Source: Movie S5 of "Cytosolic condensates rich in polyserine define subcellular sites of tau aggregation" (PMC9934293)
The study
The authors use HEK293 tau biosensor cells, which stably express CFP- and YFP-tagged tau K18 fragment with the P301S mutation. Tau seeds from the brains of tau transgenic (Tg2541) mice are delivered by lipofection, after which bright tau aggregates can form. They study how tau aggregates relate to SRRM2, an RNA-binding protein normally found in nuclear speckles.

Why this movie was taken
It is one of several live recordings following SRRM2 and tau together in the same living cells after seeding. Red: full-length SRRM2 tagged with Halo at its endogenous gene (shown magenta in the paper's figure). Green: tau-YFP; bright compact signal reports aggregated tau. Blue: Hoechst, DNA. Single merged panel, 264 by 154 pixels, 251 frames. The text gives 10-min intervals over 48 h for this type of experiment; no clock or scale bar is visible in the first and last frames, so the exact span of this clip is unsure.

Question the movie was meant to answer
Where are SRRM2 and tau in each cell over time after seeding, and does the position of either change relative to the other and to the nucleus?

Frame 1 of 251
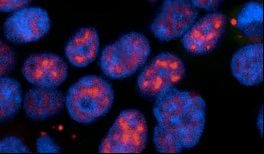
These HEK293 cells carry two reporters: the aggregation-prone tau repeat fragment fused to YFP, and SRRM2 tagged with Halo at its own gene. SRRM2 is a large, largely disordered, RNA-binding scaffold of nuclear speckles, the condensates that store and supply splicing factors near active genes. Soluble tau fragment is normally dispersed through the cell. Brain-derived seeds delivered by lipofection can template it into fibrillar aggregates, and the recording asks whether SRRM2 then leaves its speckles and where it goes.

For now, SRRM2 organization looks essentially normal. In the brighter nuclei it fills several irregular, partly joined speckles over a weaker nucleoplasmic pool, and these lie where Hoechst is weaker, as expected for interchromatin condensates. One nucleus has a round hole poor in both DNA and SRRM2, probably a nucleolus. Other nuclei show little SRRM2, which could reflect uneven expression or labelling, or speckles outside the focal plane.

A few SRRM2 puncta already sit outside the Hoechst-stained nuclei. They could be cytoplasmic granules left from mitosis, early mislocalized protein, or Halo dye trapped in vesicles. Tau-YFP is barely detectable, with only a faint haze beside one such punctum and no compact aggregate, so tau is probably still mostly soluble and too dilute to show at this display setting.

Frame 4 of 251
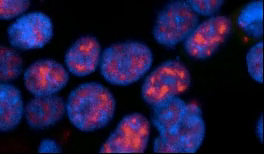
SRRM2 is still held in nuclear speckles, and no compact tau-YFP aggregate has formed. In the brightest nuclei the same speckle clusters persist, with only modest changes in outline, as expected of condensates that keep exchanging molecules while chromatin confines them. In the round nucleus with the probable nucleolus, the speckle cluster and the hole fade, then both return with the SRRM2 differently placed. Because they vanish and return together, the nucleus has probably rotated or shifted in the focal plane rather than dissolved its speckles.

The extranuclear SRRM2 puncta are much more mobile: they change position and number between frames, and those at the lower left have nearly faded by now. That fits small cytoplasmic bodies or dye-filled vesicles moving through the optical section better than anchored deposits. The large lobed nucleus now shows a small side lobe capped with SRRM2 signal, either part of this irregular nucleus or an overlapping cell. The tau haze remains faint, so nothing yet links SRRM2 position to tau.

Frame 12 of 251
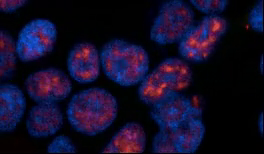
SRRM2 remains concentrated in nuclear speckles, and tau-YFP still forms no compact aggregate, so I see no sign of a seeding response. In the brightest nuclei the clusters keep their general layout while being reshaped locally, consistent with fluid condensates confined by chromatin. In the oval nucleus at left, a bar-like speckle holds for most of the interval, then weakens and breaks up late. At the same time the round nucleus loses its cluster and nucleolar hole, while its broad neighbour gains a clearer hole ringed by SRRM2. Such opposite changes suggest nuclei turning or shifting through focus rather than speckles dissolving.

Beside the tau haze, the extranuclear SRRM2 signal appears as two puncta, then one, then a smaller one, by fusion or by movement out of focus. The signal I read as capping a side lobe now lies at or just beyond the Hoechst edge, so it is more likely a cytoplasmic body against the nucleus.

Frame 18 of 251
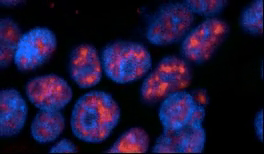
The round nucleus is probably rotating, carrying its speckles with it. Its SRRM2 cluster and nucleolar hole come back into view, and the cluster then passes from one side of the hole, beneath it, to the opposite side while the hole shifts the other way. Cytoskeletal forces on the nuclear envelope can turn nuclei like this. This strengthens the earlier reading that the cluster had left focus rather than dissolved. The broad neighbour likewise loses its hole and regains it, with SRRM2 rearranged around it. The nucleus with the strongest Hoechst signal keeps its main speckle throughout.

What I called one large lobed nucleus now looks like at least two overlapping nuclei. The SRRM2 body beside them persists outside the main Hoechst signal, dimming and recovering, so it is longer-lived than the small puncta. The punctum near the tau haze disappears, while tiny ones appear away from nuclei. Tau-YFP still shows no compact aggregate, so no SRRM2 change can be tied to tau.

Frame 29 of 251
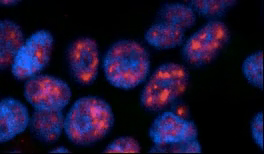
SRRM2 stays in nuclear speckles through this interval, with no compact tau-YFP aggregate, so I still see no seeding response. The nucleus just above the extranuclear SRRM2 body shows how stable speckle positions are. Its bar-like row and large oval speckle keep their places on either side of a probable nucleolus, while smaller speckles separate and round up locally. The round nucleus again loses its cluster and hole, then regains both, with the cluster first beneath the hole and then beside it, so it probably turns back and forth rather than rotating steadily.

The extranuclear body shifts between nuclei, and at times a faint Hoechst halo surrounds it. I would now consider a micronucleus or the edge of an out-of-focus nucleus, not only a cytoplasmic body. Puncta near the tau haze return, then fade. The upper nucleus now resolves into two outlines, probably overlapping cells, since I see no mitotic chromosomes.

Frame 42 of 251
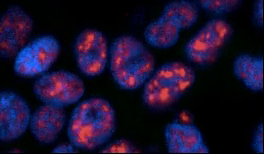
The round nucleus makes a sustained turn of more than half a revolution, carrying its speckles and probable nucleolus together. Its SRRM2 cluster passes counterclockwise from one side over the top to the other side, then below, while the nucleolar hole stays roughly opposite. Most of this turn falls within about ten frames, after the cluster had kept to one flank of the hole, so the nucleus rotates in bouts rather than at a steady pace. Motors and cytoskeleton coupled to the envelope probably drive it.

Elsewhere, speckles hold their places relative to chromatin. The strongly Hoechst-stained nucleus tilts but keeps one compact speckle in a DNA-poor pocket, and the nucleus above the extranuclear body keeps its speckles around the nucleolus. The broad nucleus narrows and indents as its speckles and hole sharpen, by deformation or a change in focal section.

The extranuclear SRRM2 body stays behind as the nucleus below moves away, so it is not part of that nucleus; its faint Hoechst rim favours a micronucleus or nuclear fragment. Tau-YFP still forms no compact aggregate.

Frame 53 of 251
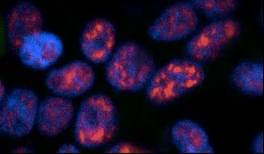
Tau-YFP shows the first signal clearly above the earlier haze: a dim, smooth patch at the left edge, outside the Hoechst-stained nuclei, seen only in the latest frame. It could be a tau-rich cell moving into view or the edge of an aggregate. Too little is visible to call seeding, and SRRM2 in neighbouring nuclei has not visibly responded.

In the strongly Hoechst-stained nucleus, the compact speckle gives way to a weaker, diffuse SRRM2 patch in the same DNA-poor pocket as the nucleus rounds and shifts. Tilt or defocus is likelier than speckle loss. The round nucleus warns of this: its cluster becomes a central streak and its hole vanishes, then both return nearly in place, so its in-plane turn has at least paused.

The extranuclear SRRM2 body fades, briefly reappears faintly and is gone, probably out of focus. The upper pair merges smoothly into one tapered outline, so a single constricted nucleus now rivals my overlapping-cell reading.

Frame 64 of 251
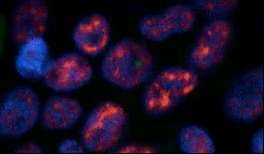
The first compact tau-YFP focus now forms, or moves into focus, within the outline of the broad central nucleus. It is faint from about frame 59, nearly lost at times, then clearest now, in a region poor in SRRM2. This is the best candidate so far for seeded aggregation. One optical section cannot tell a nuclear inclusion from a cytoplasmic aggregate above, below or pressed into the nucleus. In similar biosensor cells, cytoplasmic aggregates form first and nuclear ones lie in speckles (PMC12934672), so the lack of SRRM2 here slightly favours cytoplasmic tau. SRRM2 stays in patches elsewhere in that nucleus, so no recruitment is evident.

The left-edge tau patch persists, smooth and dim, favouring a tau-rich cell over a passing fluctuation.

Elsewhere, the lower nucleus's SRRM2 cluster shifts from its base to one flank, back, then into an oblique band, consistent with turning partly out of plane. The strongly Hoechst-stained nucleus narrows and shows little SRRM2; deformation, tilt or early decline could explain this. Neighbouring nuclei keep their speckles.

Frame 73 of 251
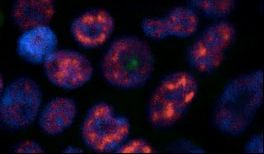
The central cell is probably now building a lasting tau aggregate. Its tau-YFP focus dims and recovers repeatedly, as expected of a small body crossing the focal plane, but by now it is larger, with a weak tau haze around it, and has shifted from near the nuclear rim to the centre. Growth by recruiting soluble tau fits, though better focus could contribute. The focus now sits in a pocket poor in both Hoechst and SRRM2. An inclusion at or beside a nucleolus could look like this, but a cytoplasmic aggregate pressing into the envelope would displace both signals too. The second reading fits better with tau that holds no speckle protein. SRRM2 stays mostly in peripheral patches, with no visible enrichment at tau.

The lower nucleus, without visible tau, becomes deeply notched as its SRRM2 changes from an oblique band to a curved rim around a central hole, probably by deformation plus turning. The strongly Hoechst-stained nucleus rounds up again but stays SRRM2-poor, making brief tilt less likely; chromatin compaction or cell decline is possible, though it has not fragmented.

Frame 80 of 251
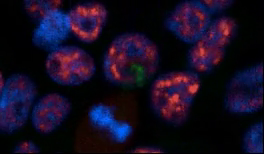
The lower cell enters mitosis, and its SRRM2 disperses. Its notched nucleus smooths and its speckles soften, then within two frames its DNA is condensed chromosomes and SRRM2 is a faint, even haze through the cell, excluded from chromatin. Speckles are known to dissolve at mitosis as kinases such as DYRK3 phosphorylate their proteins, so this loss is physiological and, with no visible tau in this cell, not evidence of seeding. The chromosomes form a dumbbell that tilts without clearly separating, probably a metaphase plate seen obliquely.

In the central cell, the tau aggregate lengthens from a compact body into a bent one reaching the nuclear rim, with faint tau just outside. This supports a cytoplasmic aggregate that indents or overlies the nucleus. A separate SRRM2-poor hole, probably a nucleolus, lies away from tau. SRRM2 sharpens mainly along the opposite side, without clear recruitment.

The constricted upper nucleus rounds up, supporting one deformable nucleus.

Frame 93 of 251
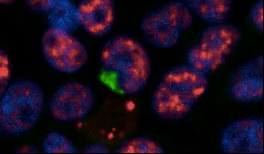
The central cell consolidates its tau into a dense, probably cytoplasmic aggregate beside the nucleus. Tau-YFP spreads as a loose mesh across the nuclear edge, then brightens and condenses into a wedge that slides along the rim into a concavity. Continued recruitment of soluble tau, perhaps with transport toward an aggresome-like site, would explain this, although better focus may add brightness. SRRM2 stays in nuclear speckles, now mainly away from tau, with no visible recruitment.

In the mitotic cell, SRRM2 condenses into cytoplasmic puncta: one appears beside the still-condensed chromosomes by frame 81 and grows large and round, then many small ones follow from frame 87. They are probably mitotic interchromatin granules, which normally form between metaphase and anaphase and vanish as speckles rebuild (PMC8437436). Their formation without visible tau shows that cytoplasmic SRRM2 need not mean tau-driven mislocalization. The condensed chromosomes leave view by frame 87. From frame 88 a small, SRRM2-poor nucleus lies at the cell's lower margin with bright puncta against it, and its SRRM2 begins to rise by frame 93. It is possibly a daughter, so division may have finished.

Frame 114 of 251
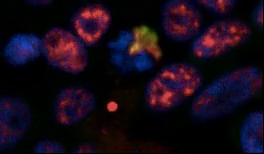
The central nucleus breaks down abruptly, and its SRRM2 merges with the cytoplasmic tau aggregate within a single frame. Beforehand the aggregate travels clockwise around the nuclear rim for many frames without acquiring SRRM2, so contact across an intact envelope was not enough. By frame 108 the speckles have blurred into an even pool. At frame 109 Hoechst brightness has about doubled in a curved, chromosome-like mass almost free of SRRM2, while SRRM2 coats the chromatin-facing side of the tau, then spreads through it. Envelope breakdown probably released the SRRM2, either in a faulty mitosis or in the nuclear collapse of a failing cell; no metaphase plate forms. The aggregate lacked SRRM2 signal when tau was brightest, so bleed-through is unlikely. Tau-YFP then falls by about half while SRRM2 holds, so defocus alone does not explain it.

A tau-free cell at the lower edge, mitotic from frame 107, spreads its SRRM2 as a strong cytoplasmic haze. Almost none surrounds the central chromatin, so capture is nearly complete.

From the first mitosis, the large SRRM2 body outlasts the small puncta, while the small nucleus at the cell's margin regains SRRM2.

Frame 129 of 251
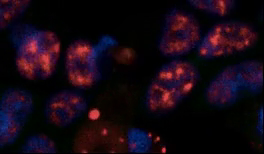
The central cell's chromatin stays condensed, and its tau aggregate still holds SRRM2. The chromatin opens from a curved mass into a ring by about frame 123, with a small SRRM2 focus in the middle. This could be a prometaphase rosette seen end-on or collapsed chromatin wrapped around trapped aggregate. The ring then breaks open and ends as a crescent pressed against a neighbouring nucleus. I see no metaphase plate or anaphase, so a failed mitosis or a dying nucleus both fit, and the aggregate need not be the cause. The aggregate flattens into a bar along the cell edge, then appears as a dim rounded body; a small tau fragment with little SRRM2 briefly appears on the opposite side. SRRM2 increasingly dominates the main body.

The lower tau-free cell probably leaves mitosis: by frame 116 it has a compact, bright DNA mass with several SRRM2 puncta around it, like mitotic interchromatin granules beside a re-forming daughter nucleus. A rounded SRRM2 haze rises next to it without visible chromosomes, so it may be another cell. The large round SRRM2 body from the first mitosis outlives ordinary granules and resembles a stable cytoplasmic speckle. Interphase neighbours keep their speckles.

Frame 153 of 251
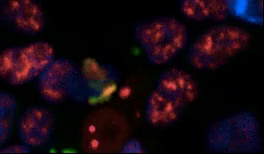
The central cell rebuilds no nuclear speckles after its chromatin breakdown, and SRRM2 remains with its tau aggregate. By frame 133 the chromatin crescent has given way to a round, diffuse Hoechst-stained area without a visible anaphase, which fits mitotic slippage into an abnormal nucleus or the remnant of a collapsed one; a different focal section could add to the change. Tau lies across it as a mesh that compacts into three parts: a broad mixed patch, a dense bar rich in both proteins, and a tau-rich arm with little SRRM2. So SRRM2 binding is uneven.

The tau-free daughter nucleus at the lower edge shows normal recovery: the puncta around it fade by about frame 144, while SRRM2 inside it rises from almost none at frame 135 to the level of its neighbours by about 147. The rounded cell beside it keeps diffuse SRRM2 and a few droplets but shows no chromosomes, so mitotic arrest cannot be claimed. The round SRRM2 body drifts beside the aggregate, near-spherical and tau-free.

A small tau focus appears beside the upper nucleus by about frame 141, without SRRM2; that nucleus keeps its speckles. The nucleus at right probably enters mitosis, condensing into a bar by frame 149.

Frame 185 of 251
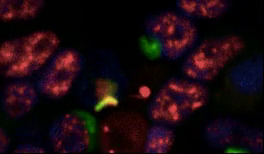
Interphase cells are now accumulating tau, mostly without SRRM2. The focus beside the upper nucleus enlarges steadily into a dense body against the envelope, probably by recruiting soluble tau, yet SRRM2 stays out of it. A tau crescent likewise comes into view along a lower-left nucleus that keeps its SRRM2 puncta. This strengthens the idea that an intact envelope keeps most SRRM2 from cytoplasmic tau.

The lower-right cell is a clear exception. From frame 155 a cytoplasmic cluster beside its intact nucleus holds one spot rich in SRRM2 and a neighbouring spot of almost pure tau. By frame 164 tau has roughly doubled through the cluster while the SRRM2 spot weakens relative to it. Tau growing around a pre-existing cytoplasmic SRRM2 body would fit, though its start is unseen.

The central aggregate compacts into a mixed patch above a tau-rich bar and still holds SRRM2, and its faint Hoechst area rebuilds no speckles. By contrast, the lower daughter nucleus now carries SRRM2 as strong as its neighbours'. The persistent SRRM2 body stays tau-free, and the rounded tau-free cell stays diffuse. The nucleus left of the aggregate dims, then shows strong speckles around a probable nucleolus, more likely turning into focus than recovering.

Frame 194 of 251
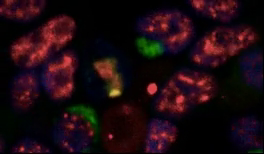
The central cell keeps SRRM2 in its tau aggregate while that aggregate changes shape. The tau-rich arm retracts or leaves focus by about frame 191, the bright bar shortens to a small cap rich in both proteins, and the mixed patch above lengthens and looks richer in SRRM2. Compaction with continued capture would explain this, but so would an uneven body turning to show more of its SRRM2-rich part. The faint Hoechst area around it still shows no speckles, so sequestration appears lasting.

The two interphase cells with cytoplasmic tau remain the contrast: the aggregate below the upper nucleus broadens against the envelope and the lower-left crescent hugs its nucleus, yet both exclude SRRM2 and both nuclei keep their speckles.

In the rounded tau-free cell, SRRM2 droplets change place and number almost every frame, as expected of small bodies moving through fluid cytoplasm. The nucleus left of the aggregate blurs and then regains its speckles around the nucleolus, supporting a change of focus.

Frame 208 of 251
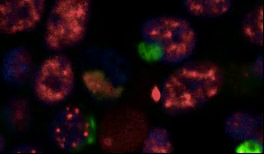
The central cell's SRRM2-bearing tau aggregate now sits beside its nucleus rather than across it. It swings to one flank of the faint Hoechst area, which by frame 206 shows as a rounded region with small gaps and no SRRM2 speckles. This favours a dim, abnormal nucleus with SRRM2 still held in the cytoplasm, although SRRM2 production may also have declined. The tau-rich cap fades after frame 203 as the body turns, so defocus is likelier than tau clearance.

The tau-free SRRM2 body stretches progressively into a pointed lemon shape. It is deformable, perhaps squeezed or pulled by its surroundings, or it is becoming too stiff to round up.

The lower-right cell's tau, mostly hidden at the field edge for many frames, returns far larger and denser beside the same weakly SRRM2-stained nucleus. No SRRM2-rich spot is visible in the part seen, so tau has probably outgrown or hidden it. The upper nucleus is indented by its aggregate but keeps its speckles. At lower left, the tau crescent thins while nuclear SRRM2 stands out as fewer, rounder puncta; reduced transcription can round speckles, but turning or a focus change could also explain this.

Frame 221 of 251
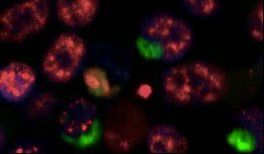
Tau is still building up outside interphase nuclei without drawing SRRM2 out. At lower left, the thin tau crescent thickens by frame 215 and then wraps around the base of its nucleus, through recruitment of soluble tau or the aggregate turning. SRRM2 stays in small round puncta inside that nucleus, with the brightest facing the tau by the end; the frames don't show whether any have left. The dense lower-right aggregate comes fully into view, also without visible SRRM2.

In the post-mitotic central cell, the aggregate becomes more compact and shows an SRRM2-rich core flanked by tau-rich material, so the two proteins share one body without mixing evenly. The tau-free SRRM2 body largely rounds up again, as surface tension would do to a deformable droplet, although rotation could contribute.

At the left edge, a compact, strongly Hoechst-stained nucleus appears with large, bright SRRM2 clusters that separate as more of it enters view. Rounded speckles could reflect low transcription or stress, but no tau is visible there.

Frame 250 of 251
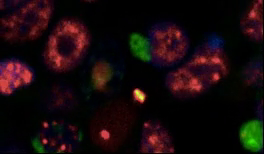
The long-lived SRRM2 body from the first mitosis now becomes a site of tau accumulation. Tau-YFP first shows at one corner at frame 233, spreads along a flat edge by 234–236, then forms a bright band along the middle with SRRM2 around it. Its tau signal climbs for the rest of the movie while SRRM2 stays almost constant. Here SRRM2 came first and tau later, the reverse of the central cell, so a cytoplasmic SRRM2 body may be able to gather or template tau. In related biosensor cells, tau aggregates preferentially grow with such SRRM2 assemblies (PMC12934672). Signal confined to the tau channel makes broad autofluorescence less likely, although a tau-rich face turning into focus could contribute.

The central aggregate dims in both proteins from about frame 240, so defocus or cell decline is likelier than selective release of SRRM2. In interphase cells, tau beside the upper and lower-left nuclei still lacks clear SRRM2, and both nuclei retain speckles. The dense lower-right aggregate gains a tiny possible SRRM2 spot at its edge, too weak to call recruitment. The rounded tau-free cell keeps its diffuse SRRM2 and shifting droplets.

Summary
SRRM2 is a mobile component of nuclear speckles, normally confined with them inside the nuclear envelope, while tau aggregates by recruiting soluble reporter. Times assume 10 min per frame; this clip shows no clock. Early on, SRRM2 stayed in speckles that changed shape and moved with turning nuclei, and no compact tau was visible. A faint tau focus appeared in the central cell by about frame 59 (9.7 h) and became a dense, probably cytoplasmic aggregate by frame 93 (15 h), with speckles intact. A tau-free neighbour entered mitosis near frame 77 (13 h), dispersing SRRM2 and later forming cytoplasmic puncta. Between frames 108 and 109 (18 h) the central nucleus broke down, and its SRRM2 merged with tau in a single step. No plate or anaphase followed; from frame 133 (22 h) a faint, abnormal nucleus or remnant showed no speckles while the aggregate retained SRRM2. Two interphase cells showed perinuclear tau by frame 185 (31 h), yet kept nuclear SRRM2; a third had a cytoplasmic SRRM2 spot within its tau from frame 155 (26 h). A persistent cytoplasmic SRRM2 body gained tau-YFP from frame 233 (39 h).

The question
Largely answered for these cells. In interphase, SRRM2 stays mainly in nuclear speckles even when tau lies against the nucleus (frames 93, 185 and 250). In the central cell, tau first overlies or indents the nucleus (59–80), then moves along its rim (93–108). At 109 the chromatin condenses and nearly all visible SRRM2 leaves it for the tau, where it remains (185–208), while speckles do not visibly return. Whether this was a faulty mitosis or a nuclear collapse in a failing cell is unresolved. Position changes the other way in the SRRM2 body, where tau joins SRRM2 already in the cytoplasm. Tau-free mitotic cells also put SRRM2 in the cytoplasm, and one probable daughter regained nuclear SRRM2 by about frame 147, so exit alone is not tau-specific; retention on tau is. A single optical section cannot exclude small nuclear aggregates or unseen speckles.

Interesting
1. Losing the nuclear envelope may open the way to SRRM2 capture. Long perinuclear contact brought no enrichment, whereas overlap appeared within one frame of chromatin condensation, leaving much less cytoplasmic haze than in a tau-free mitosis. Confidence is high for the timing and low for the cause, from one cell. Add an envelope marker, mitotic and viability reporters and faster imaging, then compare cycling cells, G2-arrested cells and cells whose envelopes are ruptured by laser.

2. A cytoplasmic SRRM2 body may gather tau. This long-lived, deformable body stayed tau-free for about 150 frames, then filled with tau while SRRM2 held steady; the lower-right cluster may be a second case. Tau is reported to grow preferentially with such assemblies in related cells (PMC12934672). Confidence is moderate, because focus could shape the time course. Image in 3D, measure CFP–YFP FRET, and deplete SRRM2 or target it to the cytoplasm.

3. Mitotic SRRM2 puncta have different fates. Around one probable daughter nucleus they faded as nuclear SRRM2 recovered over about 5 h, while one body from the first mitosis persisted to the end. A rounded cell full of SRRM2 showed no chromosomes, so arrest, dying or an out-of-plane nucleus remain possible. Confidence is moderate. Track whole volumes with cyclin B and viability reporters, and test whether DYRK3 inhibition changes how long the bodies last.

